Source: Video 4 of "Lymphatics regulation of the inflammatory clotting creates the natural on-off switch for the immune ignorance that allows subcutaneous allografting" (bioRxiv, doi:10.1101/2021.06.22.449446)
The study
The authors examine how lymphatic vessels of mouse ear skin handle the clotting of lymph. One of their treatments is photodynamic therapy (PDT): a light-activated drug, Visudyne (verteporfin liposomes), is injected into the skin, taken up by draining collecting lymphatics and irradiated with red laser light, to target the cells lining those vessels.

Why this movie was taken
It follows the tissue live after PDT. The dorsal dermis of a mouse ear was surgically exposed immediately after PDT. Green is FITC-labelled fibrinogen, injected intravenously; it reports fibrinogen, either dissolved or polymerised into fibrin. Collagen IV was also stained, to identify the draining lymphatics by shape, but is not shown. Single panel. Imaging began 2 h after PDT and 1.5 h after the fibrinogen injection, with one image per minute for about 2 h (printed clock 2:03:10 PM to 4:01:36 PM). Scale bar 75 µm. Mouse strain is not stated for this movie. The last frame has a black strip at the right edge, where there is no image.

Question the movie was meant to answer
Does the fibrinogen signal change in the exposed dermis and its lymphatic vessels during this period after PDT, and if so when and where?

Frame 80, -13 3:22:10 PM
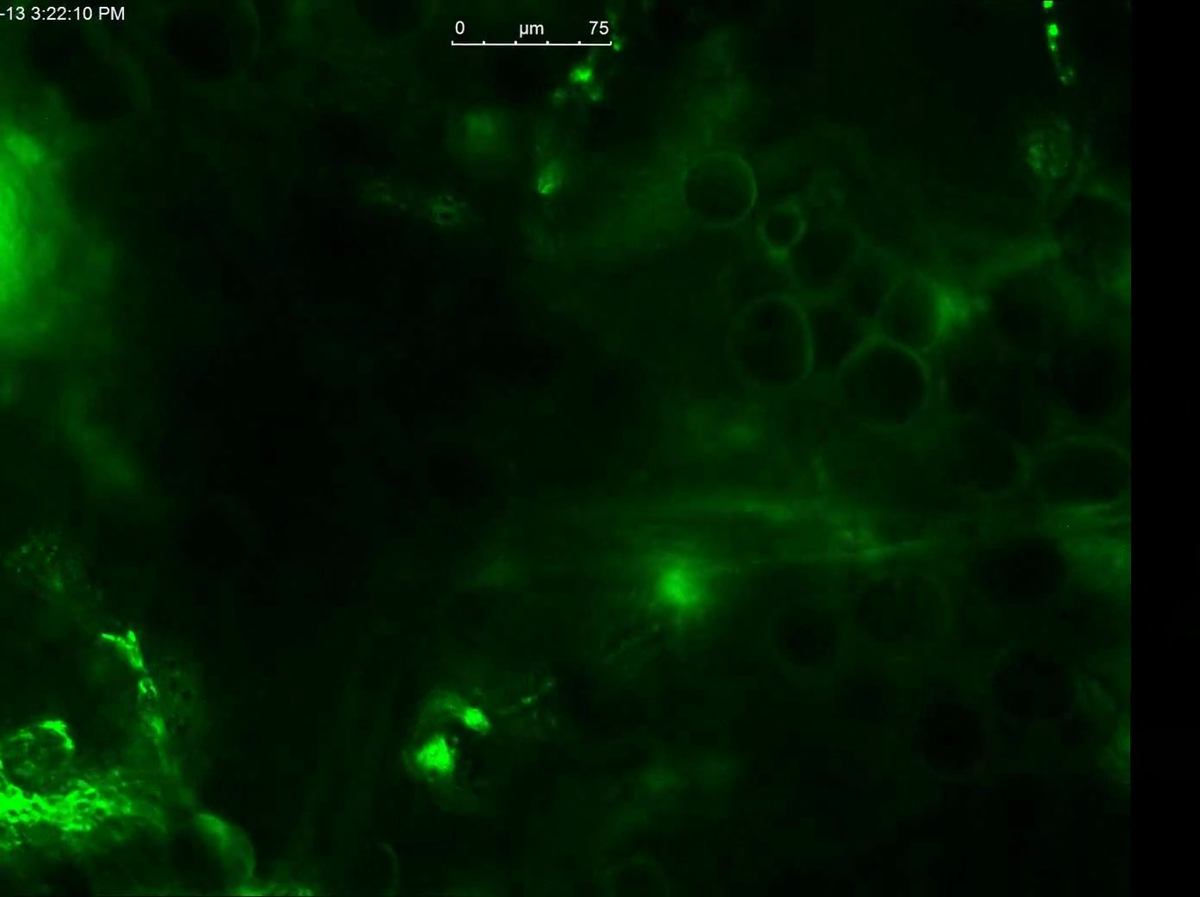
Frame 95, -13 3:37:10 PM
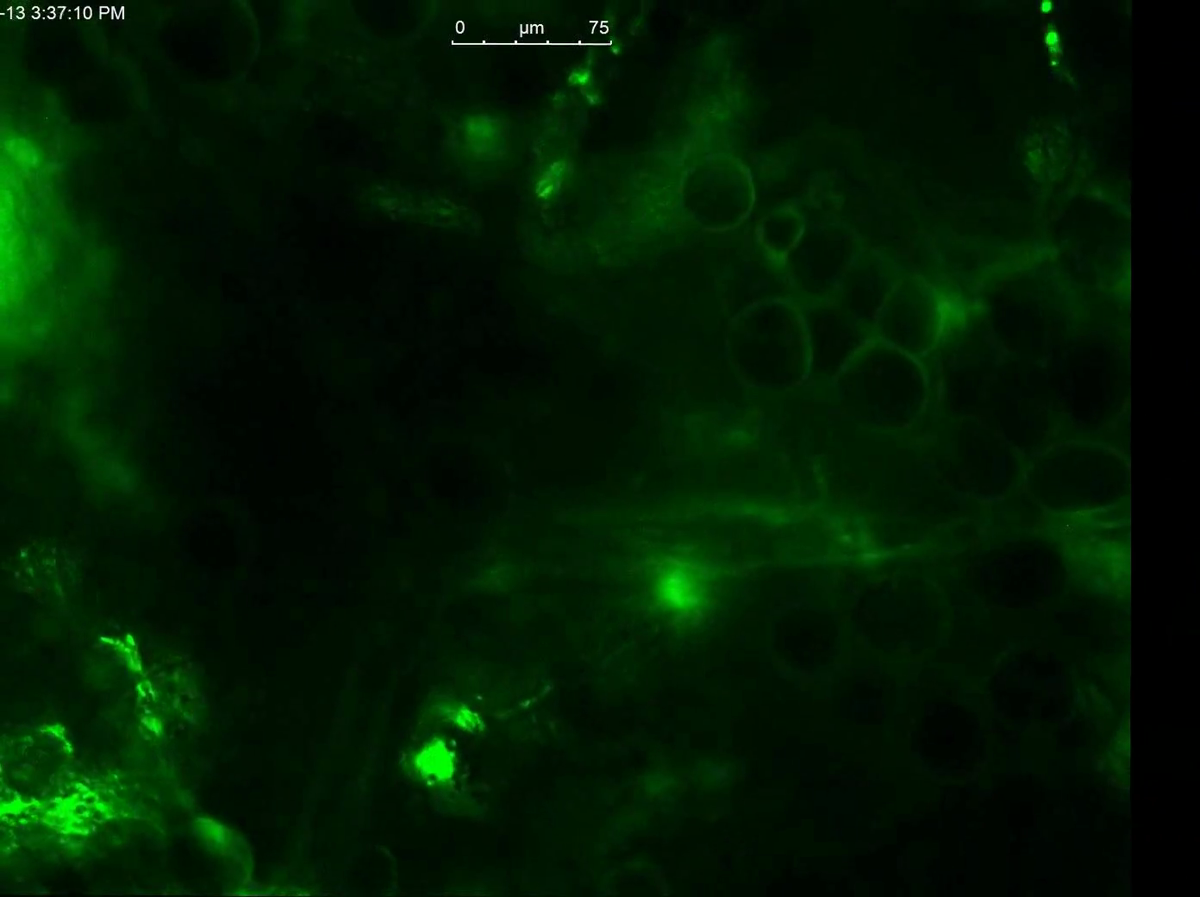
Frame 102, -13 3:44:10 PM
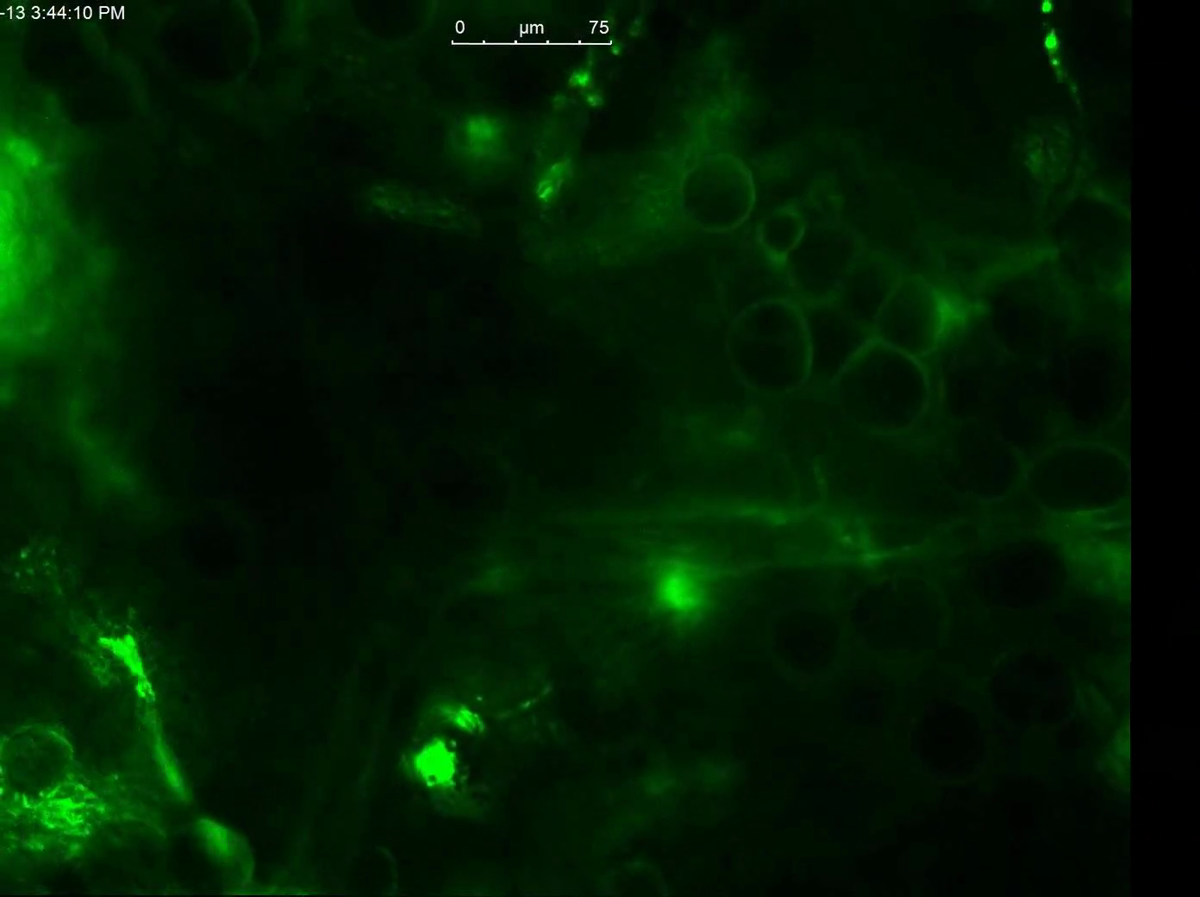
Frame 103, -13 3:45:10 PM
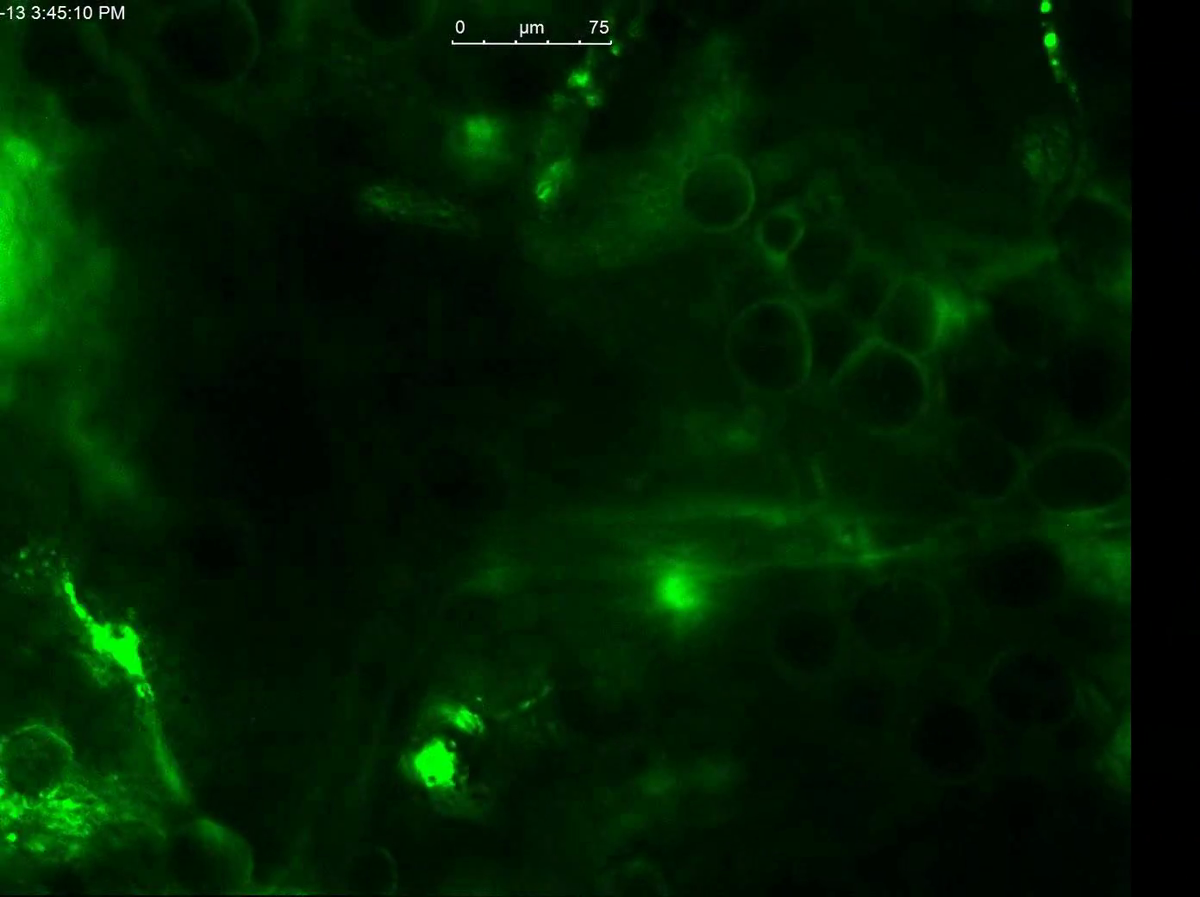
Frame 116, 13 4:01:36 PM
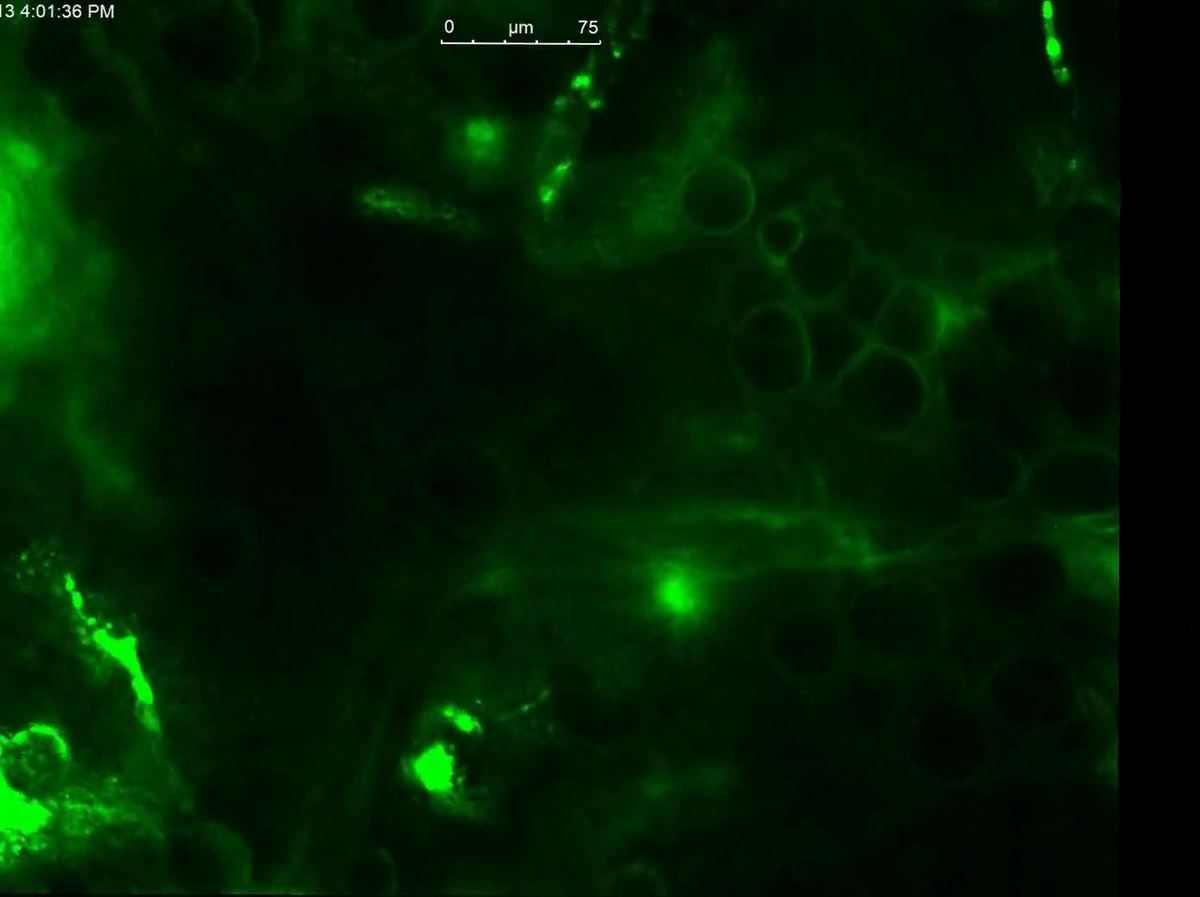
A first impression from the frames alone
A beaded arm about 30 µm long appears within one minute, joins two labelled bodies, breaks into beads and then stays fixed. Seen: between 3:44 and 3:45 the fork fills into a solid body and a bright arm joins it to a granular patch that had been visible since about 3:05. By 3:48 the arm is a row of beads. Body and beads then hold their places until 4:01, while nearby outlines stay put. Known: fibrinogen exposed to thrombin can gel quickly, and a thin fluid column or stretched cell process can break into beads. Inference: this could be abrupt fibrin formation in a small channel, labelled fluid entering and then stalling there, or a dying cell process fragmenting after PDT. A sudden event followed by arrest suits clotting better than ordinary cell migration. It is the best candidate here for a local clotting event, but the channel is not identified as lymphatic.

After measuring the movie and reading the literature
Sudden glowing arm is probably delivered, not grown
In one spot of one injured mouse ear, a bright beaded arm that appeared within a minute is probably labelled plasma or soft clot pushed along a narrow channel that had already carried two earlier surges, although the vessel type and whether the material had clotted were not tested.

First, what cannot be settled: the file has no vessel marker, non-clotting tracer, fibrin-specific stain or depth series, so neither the channel's identity nor clotting can be tested. A test of my own reading, whether the lobe below loses label whenever the track gains it, was negative over the whole movie (Spearman 0.02).

The sudden arm itself is real. Between 3:44:10 and 3:45:10 the arm box nearly doubles in brightness and the fork body saturates, while adjacent tissue changes little. It is the largest one-minute gain on the track. Fat-cell outlines beside it move by no more than 0.3 pixel. The arm is about 38 um long and 4-5 um wide where isolated. It is one event in one animal.

It was the latest of 3 surges on this track. In frames 27-30 a plug moves up about 60 um and lodges at the fork; this is the only one followed as a travelling body. In frames 60-63 the fork enlarges and faint granular label appears along the future arm. At frame 100 a plume vanishes right of the fork and appears left of it. At frame 103 the arm and body brighten while the column and lobe below dim, but that loss is only about a third of the gain. Of 5 large lobe drops, 3 coincide with body gains and 2 do not. The streak also reverses in frames 61-62.

Afterwards the pattern is not fixed: 2 of 3 tracked beads move about 5 um toward the third, and the column's lower edge advances about 29 um.

I favour delivery along an existing narrow channel, then packing (about 60%). This is the first reader's option of fluid entering and stalling. Fibrin forming in place (17%) is weaker because material visibly moved before and after, but it would explain the excess signal, and gelation after arrival is open. A blood capillary, pressure and surgical injury are inferences. A lymphatic branch is possible: Fig. 9 shows red cells entering treated lymphatics.

The paper cites this movie for slow wall deposition, admits leakage from microinjury, and crops this corner from its still. Figures 4, 6, 7, 8 and 9 do not show this event. The nearest opened paper, PMC3978193, already reports vessel leakage and occlusion after such treatment. Only the surges and late packing at this one site are left as new.

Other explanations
1) Abrupt fibrin formation in place, about 17%. For: largest step in a single minute, then partial hold; visible upstream loss covers only about a third of the gain, so new signal is needed; faint label already lay on the path. Against: plug seen travelling earlier on this track; 2 of 3 beads and the column edge keep moving.
2) Labelled leukocyte or other cell, moving or fragmenting, about 10%. For: granular bodies, beads; Fig. 8A shows leukocytes around lymphatics within hours. Against: 38 um in <=60 s (>=0.6 um/s) and a body brightening to saturation.
3) Transport, but in a lymphatic branch or tissue cleft rather than a blood capillary, about 8%. For: lymphatic PDT; Fig. 9 shows red cells can enter decellularised lymphatics, so dark gaps do not prove a blood vessel. Against: 4-5 um is narrower than the collectors in Figs 6-9.
4) Local depth change or display artefact, about 5%. For: no z-stack. Against: neighbours stay put and change is confined to the track.

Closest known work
Nearest opened: PMC3978193 (passages), same group and preparation; anti-lymphatic PDT occludes lymphatics, and the high verteporfin dose also leaks and occludes blood vessels. No minute-scale fibrinogen movement in the passages read. PMC2362794 (passages): i.v. verteporfin with light gives stasis, with platelet thrombi and red-cell extravasation discussed; rats, no labelled fibrinogen. What is left as new is only the sight of 3 surges and late packing on one track. Abstract or opening only: PMC10495839 and PMC13334891 (capillary stalling in brain), PMC8652051 (lymph coagulation review), PMC7990195 (model of micro-emboli in small vessels).

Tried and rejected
Drift: rejected. Fixed final state: rejected, 2 of 3 beads move. Single isolated event: rejected, 3 surges. Closed transfer from the visible lobe: rejected, gain 295k against loss about 110k. A general lobe-to-arm link: not supported, Spearman 0.02; only 3 of 5 large lobe drops match a body gain, with thresholds chosen after seeing the data. Strictly upward motion: rejected, streak peak reverses in frames 61-62, which may be one pulse leaving and another entering. Repeat in other movies: no fibrinogen channel. Dark gaps as blood cells: not resolvable.

